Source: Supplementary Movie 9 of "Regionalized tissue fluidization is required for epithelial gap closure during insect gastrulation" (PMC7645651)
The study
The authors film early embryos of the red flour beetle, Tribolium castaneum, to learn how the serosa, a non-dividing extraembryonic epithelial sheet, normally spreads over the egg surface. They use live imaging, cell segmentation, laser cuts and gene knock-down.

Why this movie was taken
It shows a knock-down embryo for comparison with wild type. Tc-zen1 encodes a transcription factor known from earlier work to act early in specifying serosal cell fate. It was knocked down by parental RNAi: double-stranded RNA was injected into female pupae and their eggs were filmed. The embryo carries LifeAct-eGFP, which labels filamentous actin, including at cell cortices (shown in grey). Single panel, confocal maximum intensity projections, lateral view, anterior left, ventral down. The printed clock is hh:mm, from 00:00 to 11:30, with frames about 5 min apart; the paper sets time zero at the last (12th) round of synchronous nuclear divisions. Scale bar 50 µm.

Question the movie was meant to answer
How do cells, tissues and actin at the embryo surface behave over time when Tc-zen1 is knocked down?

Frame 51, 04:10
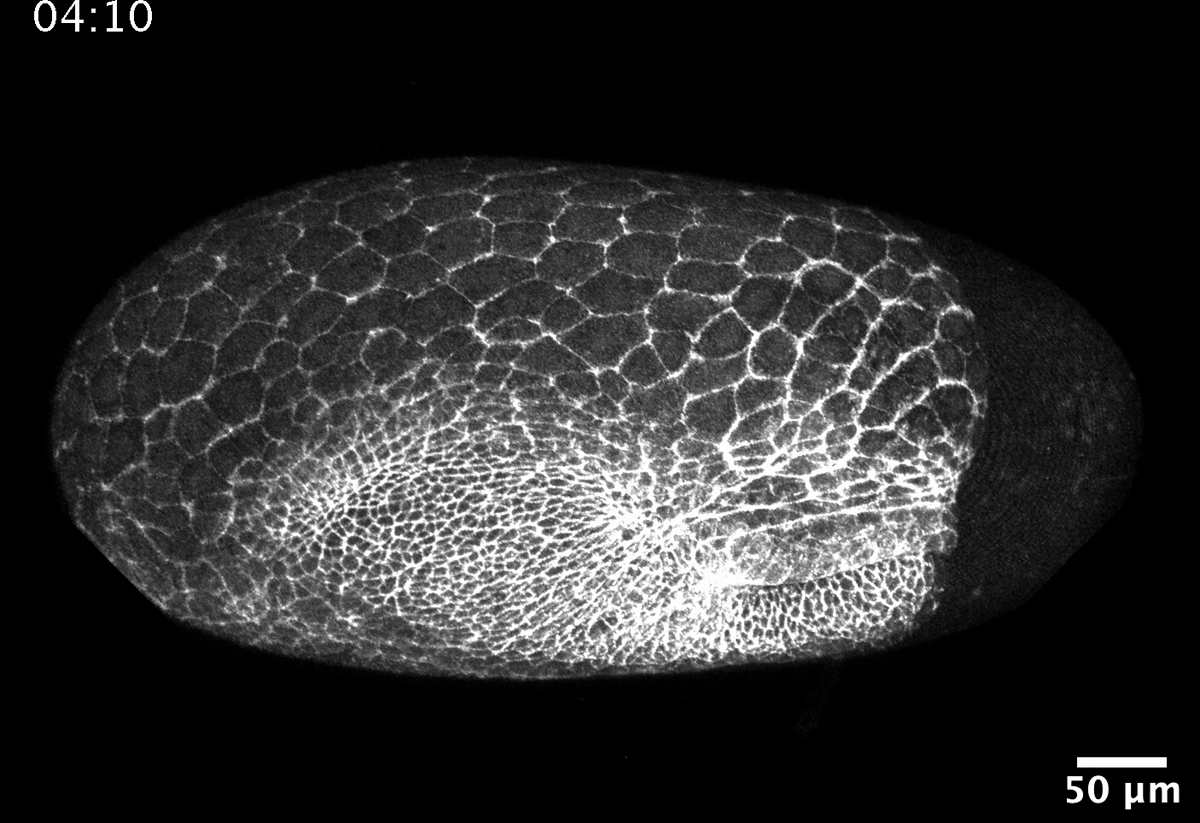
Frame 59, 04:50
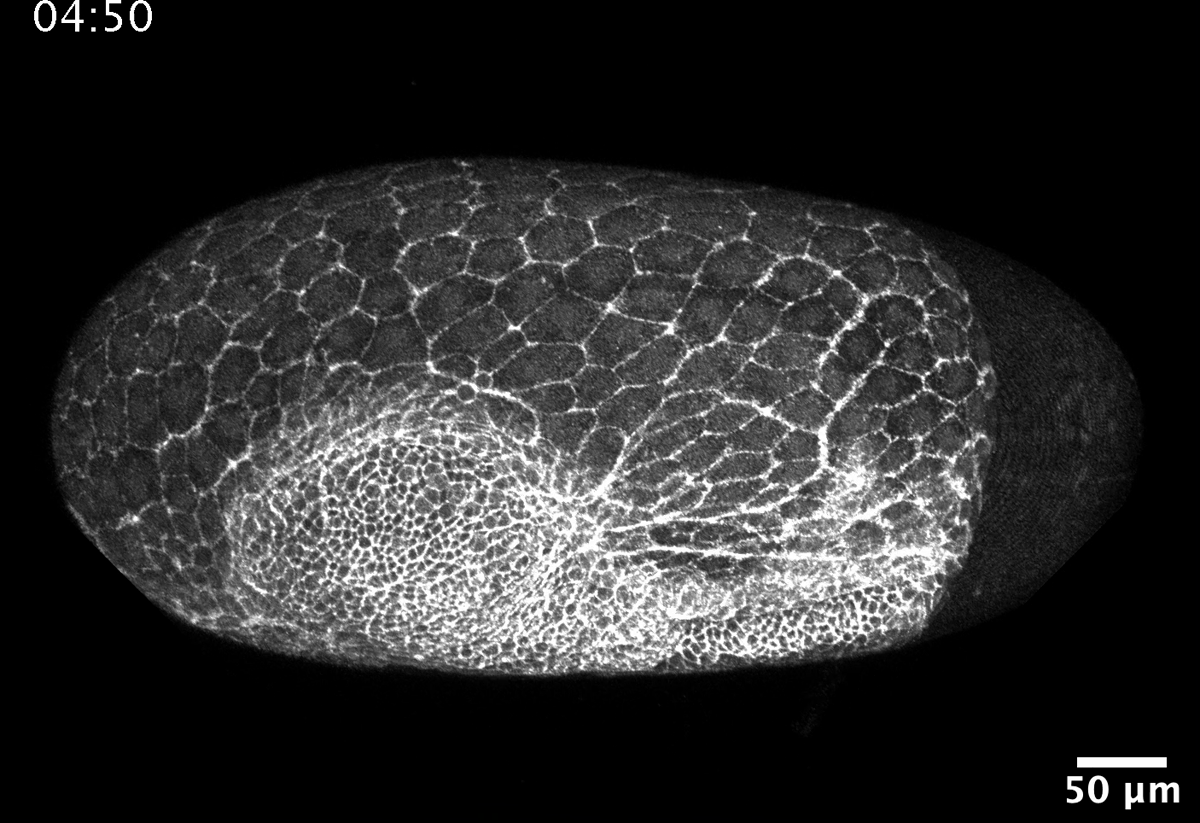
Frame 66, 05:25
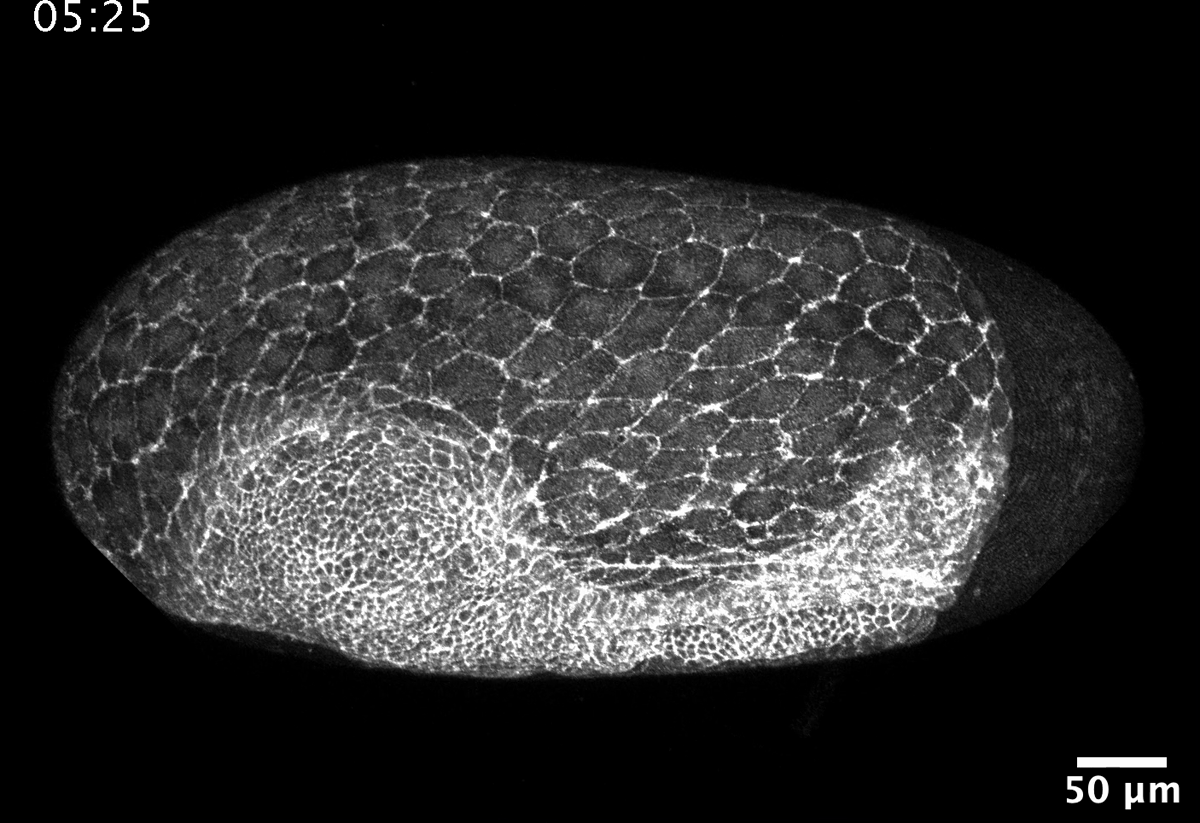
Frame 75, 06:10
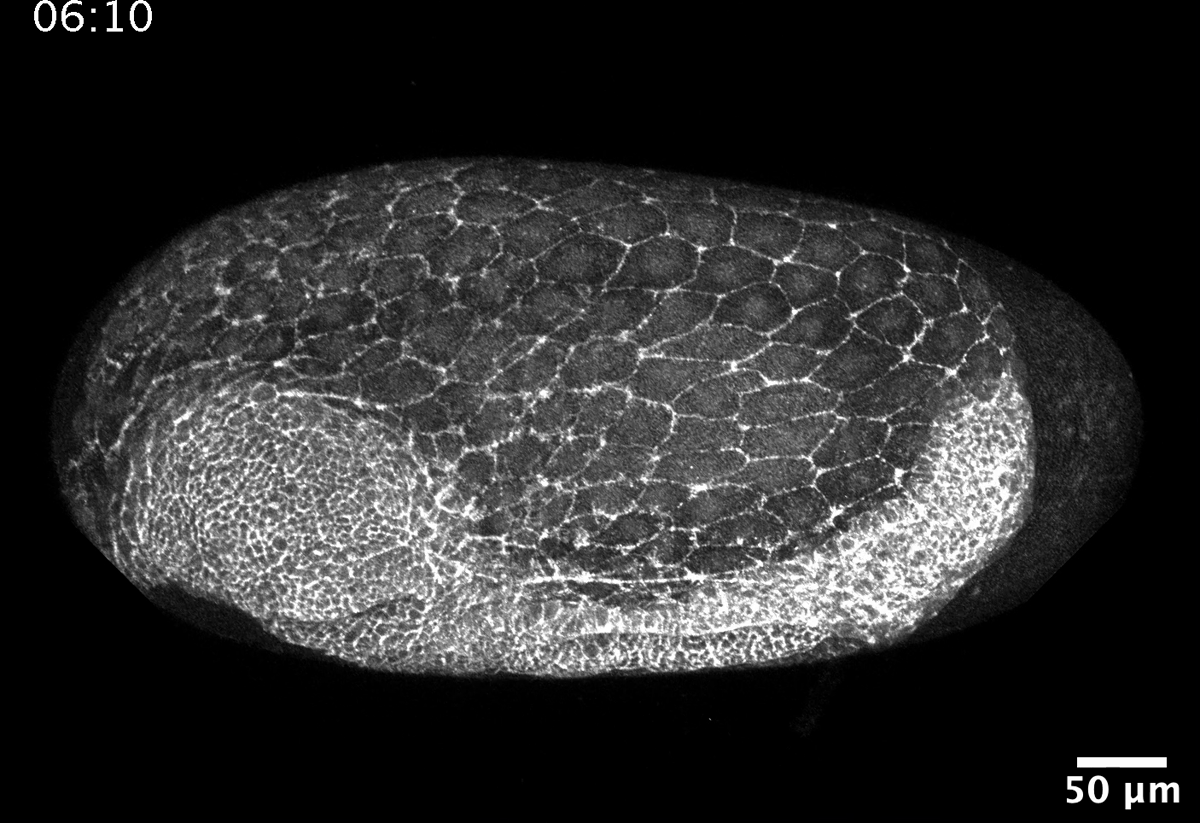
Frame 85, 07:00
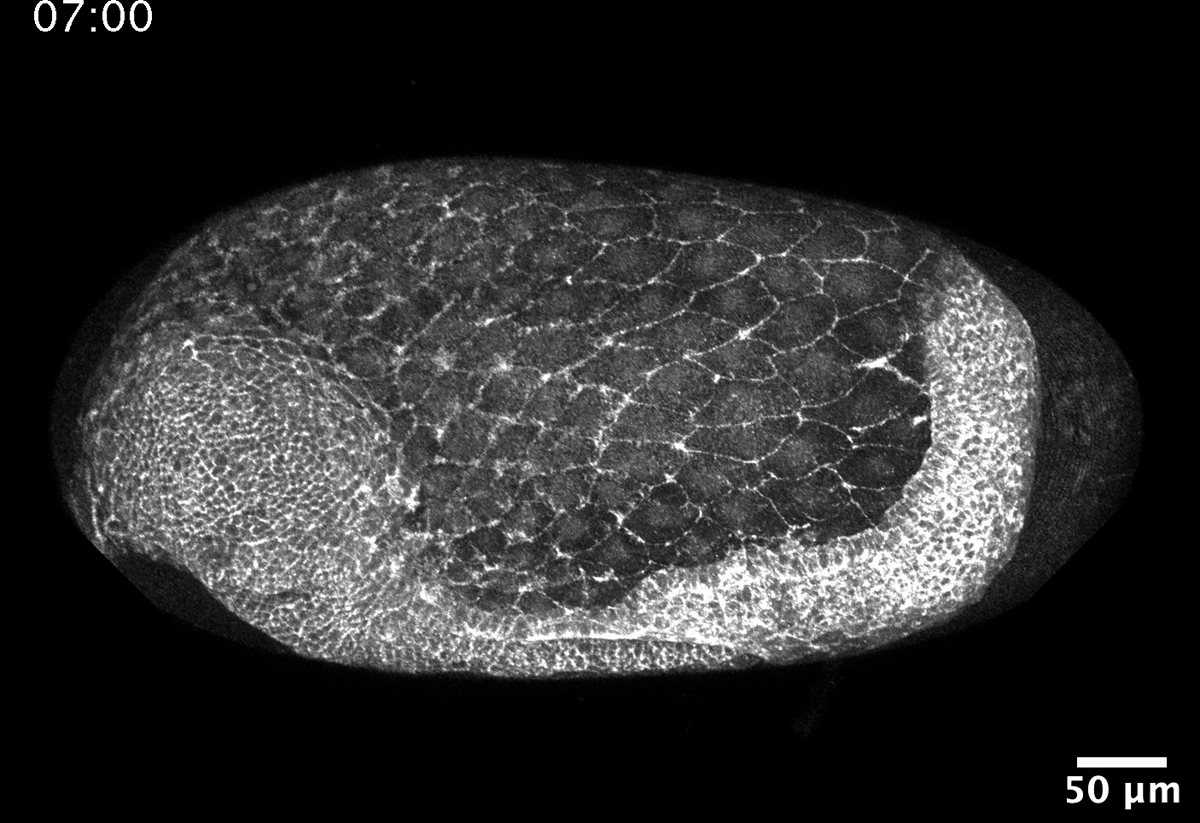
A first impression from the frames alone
One actin-rich convergence point may persist for about four hours and travel with the head-trunk corner. Seen: the dorsal convergence focus at 04:10, the tip of the cell fan at 04:50, the bright cluster behind the head at 07:00 and the cluster at 07:25-07:35 all sit at the same anatomical corner. Together they form a plausible continuous path moving anteriorly, by eye on the order of 100 µm or more. The cluster is largely gone by 08:30, about when the ventral part of the head's rear edge retreats and the notch opens. The notes treated these as separate transient tension points. Inference: this may be one long-lived anchor or rosette where embryo and presumptive amnion meet, and its release could allow the head to rotate. Alternatively, the moving corner may recruit new cells and actin continually.

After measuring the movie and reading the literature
Head-corner bright spots are not one anchor
In one beetle embryo lacking Tc-zen1, the cells that converge behind the head at 04:10 are not the cells that form the bright spots there three hours later, so the spots are not one lasting anchor.

What could not be tested comes first: no myosin image, no laser cut and no second actin-labelled knock-down embryo are available here, and cells were followed as points, not outlined by hand.

After Tc-zen1 knock-down the head stays bare, so the angle between head, trunk and broad-celled flank can be watched for hours. The first reader joined bright actin features there, from 04:10 to 07:35, into one travelling anchor whose release might free the head to turn.

The features are real. At 04:10 narrow cells point to one spot, and a radial score finds it at about twice the reference level. A second centre sits at the fold mouth at the same time, and two or three spots are present at 07:00-07:35. Frames are individually rescaled, so raw brightness was not used.

The 04:10 rosette is not the later cluster. With optical flow and with a separate patch tracker, 0 of 13 rosette points reach a late spot and 0 of 26 late-cluster points trace back to the rosette; gaps are 32-66 µm. Rosette tracks are noisy with the patch tracker (8 of 13 return within 20 µm), but the backward tracks from the clusters are clean (26 of 26 within 19 µm). The corner moves forward about 140 µm with the embryo while its cells change.

The later part is less clear. Of the points at the 04:50 fan tip, 8 of 13 end within 20 µm of a late spot, and the upper cluster's material was already in that fan. One vertex between flank cells was followed from 03:50 to the rear edge of the head at 07:00, and its material was often brighter than controls (9 of 13 sampled frames). A structure lasting two to three hours is therefore possible. Whether it pulls is untested.

The release idea is weak. The head turns from at least 05:40 and speeds up near 07:40, in 3 of 3 overlapping patches on one head. The lower spot persists until about 08:30. The upper spot does dim briefly at the speed-up, and dark broad cells wedge in at the same time, so cause cannot be separated, and egg curvature may exaggerate the turn.

The paper uses this movie to show a missing cable and an open head; the figure and passages read do not mention these foci, and the image of Supplementary Fig. 3B could not be opened. Rosettes and intercalation are known in wild-type serosa (PMC6794076), and the altered head rim is known after Tc-zen1 loss (PMC11274815). What remains is a one-embryo description of successive foci; the single anchor is not supported.

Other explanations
1. One anchor made of the same cells from 04:10: contradicted by 0 of 13 and 0 of 26; about 4%.
2. A shorter-lived structure continuous from the 04:50 fan tip, or from a flank vertex, to the 07:00-07:30 cluster: partly supported (8 of 13 fan-tip points; 1 vertex followed); about 25%. That it acts as an anchor is untested.
3. Loss of the focus lets the head rotate. The order is mostly against it. The head already turns 1.0-1.1 degrees per frame at frames 69-83, 0.7-0.8 at 85-93, then 1.7-2.2 at 93-111, in 3 of 3 overlapping patches on one head. The speed-up starts about 07:40; the lower spot stays bright until about 08:30 and the upper is gone by 08:05. Against my reading: the upper spot dims from about 1.41 to 1.23-1.26 at frames 93-95, at the speed-up, before a brief recovery to 1.37. A role for the upper spot, or for the dark cells wedging in at the same time, cannot be separated; egg curvature may inflate rotation. About 10%.
4. Projection overlap or frame rescaling: explains some brightness but not the cell patterns; about 5-10%.

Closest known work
Nearest: PMC6794076 (opened, passages): in wild-type Tribolium, serosal cells intercalate during spreading and form multicellular rosettes. Same kind of transient convergence; differs in genotype, label and place.
PMC7645651 (source; opened): same movie; no cable, open head; no corner foci in the parts read.
PMC11274815 (opened, passages): Tc-zen1 RNAi gives enlarged uncovered heads and diffuse cell packing at the head rim, and it cites ectopic supracellular actin cables from earlier work that I did not open. Same border and genotype; nuclear label, no focus tracking in the parts read.
PMC6047830 (opened, passages): most cells once called amnion become embryo; wild type.
PMC7536231 (opened, passages): Tc-zen1 RNAi enlarges head and amnion; no actin in the parts read.
LEFT AS NEW: only a description, in one embryo, of successive bright foci at the head-trunk corner after Tc-zen1 knock-down. The proposed single anchor is not left.

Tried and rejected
Local contrast as a general focus detector: misses the visible rosette. Absolute intensity: frames are rescaled. Head-lobe thresholding: broken masks after frame 99, replaced by tracked patches. Frames after 113 for rotation: patch jitters. Movie 10: could not test an actin focus. My earlier wording that the late spots all brighten late was dropped, since it holds for 2 of 3.

